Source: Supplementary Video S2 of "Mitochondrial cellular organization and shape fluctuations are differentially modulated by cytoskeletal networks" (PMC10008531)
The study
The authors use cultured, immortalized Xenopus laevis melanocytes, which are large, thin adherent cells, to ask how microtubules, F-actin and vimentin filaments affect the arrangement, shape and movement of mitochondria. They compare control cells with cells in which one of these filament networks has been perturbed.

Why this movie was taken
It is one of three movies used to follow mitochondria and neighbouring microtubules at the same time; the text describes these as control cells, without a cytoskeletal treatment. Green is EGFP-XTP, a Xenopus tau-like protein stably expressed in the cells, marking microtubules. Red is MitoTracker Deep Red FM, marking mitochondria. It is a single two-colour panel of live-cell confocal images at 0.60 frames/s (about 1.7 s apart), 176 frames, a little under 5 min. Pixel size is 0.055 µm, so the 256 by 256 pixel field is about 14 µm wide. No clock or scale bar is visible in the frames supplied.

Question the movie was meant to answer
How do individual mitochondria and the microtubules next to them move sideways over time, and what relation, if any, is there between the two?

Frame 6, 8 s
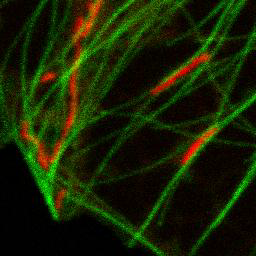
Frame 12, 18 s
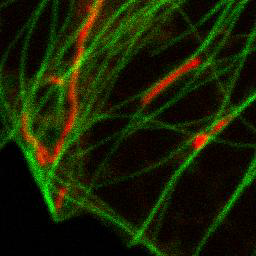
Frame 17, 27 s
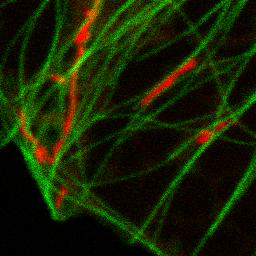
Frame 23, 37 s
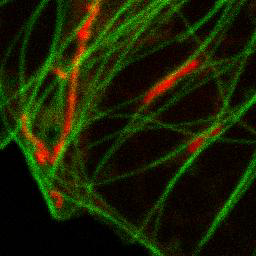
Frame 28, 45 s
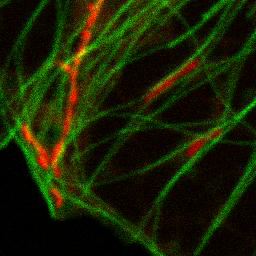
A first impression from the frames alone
One-shot MitoTracker flash passing from mitochondrion to mitochondrion, with a probable late flash at the inner edge. Seen: each organelle brightens once and then stays dimmer to the end. Earlier notes place this at about 10 s (shorter isolated), 35 s (longer isolated), 52 s (threaded shaft) and 55 s (marginal arm). The contact sheets add a candidate the notes missed: mitochondrial signal at the inner edge of the field is very bright at 107-116 s and weaker by 124-132 s. EGFP-XTP shows no matching change. Inference: self-quenched dye is released as each organelle depolarizes, probably from light stress. The order is not explained by size alone, because the small corner-tip mitochondrion is brightest only around 45-65 s. No recovery is visible over 4 min, unlike a brief reversible potential flicker. The 'control' motion may therefore come partly from damaged organelles.

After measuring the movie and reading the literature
Imaged mitochondria flare once, then lose their dye
In one control cell, two well-separated mitochondria each brightened once within seconds and then stayed about a third dimmer while dye appeared around them, which fits loss of membrane charge, probably but not provably caused by the stain and the laser.

What cannot be tested comes first. This material has no independent potential probe, matrix marker, laser or dye dose series, or uncoupler control, so the cause of what follows is inferred.

Mitochondria hold positively charged dye because their inner membrane is charged. Packed dye quenches itself, so a mitochondrion that loses its charge can flare before it fades. In this one movie, 2 of 2 isolated mitochondria do so. The long one is steady for 20 frames, jumps along its whole length in one frame at 35 s, and settles within about 10 s at 0.7 of its start. Red appears around it in the same frame. The short one flares at about 10-23 s. Red in a mitochondrion-free lamella rises and falls later, while green stays steady. Focus, gain and bleaching do not explain this combination for the long organelle. Four other regions (shaft, arm, tip, inner edge) peak and then stay dimmer, but moving material crosses them, my tip tracker failed, and the inner-edge rise is partly a mitochondrion entering.

Video S1 repeats the asynchronous falls, 4 of 4 readable traces, but there the brightening is mostly in peak rather than total signal. S3 and S9 show none by eye; S4 and nocodazole are unresolved. So this is not an inevitable result of the protocol, and S3 argues against a simple light-dose account, though laser power is not given.

Depolarization with dye release is the best reading; light plus dye is the likely trigger. Lasting swelling is not shown, since width is back by frame 71. Lack of dye recovery does not prove lack of potential recovery. 'Passing' is only a time order.

The reader's worry that the control motion comes from damage is not supported by 2 organelles: the long one, plotted in Supplementary Fig. S8, jitters equally before and after. Most of that kymograph is nevertheless of a post-flash organelle. The short one's run slows as its flash develops, a single case with evidence both ways.

The paper's kymographs in Figs S7 and S8 show the dimming without comment, and the passages read do not report the events. The phenomenon is in print: PMC8161535 describes MitoTracker-stained mitochondria that brighten, then lose dye, and blames phototoxic depolarization. What remains is single-organelle timing in one frog cell, with partial support from a second: a quality-control remark, not a new finding.

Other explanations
1. Focus or shape change: against for the long organelle (total, halo and distant red change, green does not, fall is permanent); contributes to the short one's bulb and cannot be excluded for shaft, arm and tip. 5-10% as main cause in the isolated pair.
2. Photobleaching alone: against; it cannot brighten, and about -4%/min cannot give a 30% step in about 10 s. Under 2%.
3. Gain, display or laser change: against; times differ between organelles, background and green are constant. Under 2%. Such a jump does occur in S4 after frame 150.
4. Entry of a bright mitochondrion: explains part of the inner-edge rise, not its fall in view.
5. Depolarization or permeability transition unrelated to imaging: about 20-25%; S3's lack of events under the same nominal frame rate leaves room for a cell-specific cause.
6. Brief reversible flicker: dye does not recover over 3-4 min, but loss of free dye could hide recovery of potential, so this is not excluded.

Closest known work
PMC8161535 (opened, passages) is the nearest: MitoTracker Red-stained mitochondria brightened in the first tens of frames and then lost fluorescence; the authors attribute this to release of aggregated cationic dye on depolarization caused by phototoxicity, with background haze and swelling. It also measures MitoTracker Deep Red phototoxicity near 633 nm. Same: brighten, lose dye, haze. Different: dye in the time course, SIM, whole-image intensity, mammalian cells. Left as new: only the single-organelle timing, in frog melanocytes.
PMC11853634 (opened, passages): laser plus red MitoTrackers or TMRM gives reversible pearl-necklace mitochondria; same artefact warning, no dequench step in the passages read.
PMC10627182 (opened, passages): far-red potential dye and laser-flash depolarization; no brighten-then-dim step in the passages read.
PMC9146742 (abstract only): model of transient and permanent pore openings under TMRM photon stress.
PMC6160719 (abstract only): transport in axons with mitochondria damaged by laser phototoxicity.

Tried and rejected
Frame repeats, gain and offset: clean but for truncated frame 176. Automatic detector: rejected for flash height (missed both S2 positives), kept for falls only; its S4 and NOC falls were not checked one by one. Tight tip tracker: rejected, pinned to its limit. Two thick-cytoplasm haze regions: rejected because green changed too. Motion spoiled by damage: tested in 2 organelles, no consistent change. Spread between organelles: time order only, no distance test run. S1 upper-left organelle: trace not read because output was cut off.

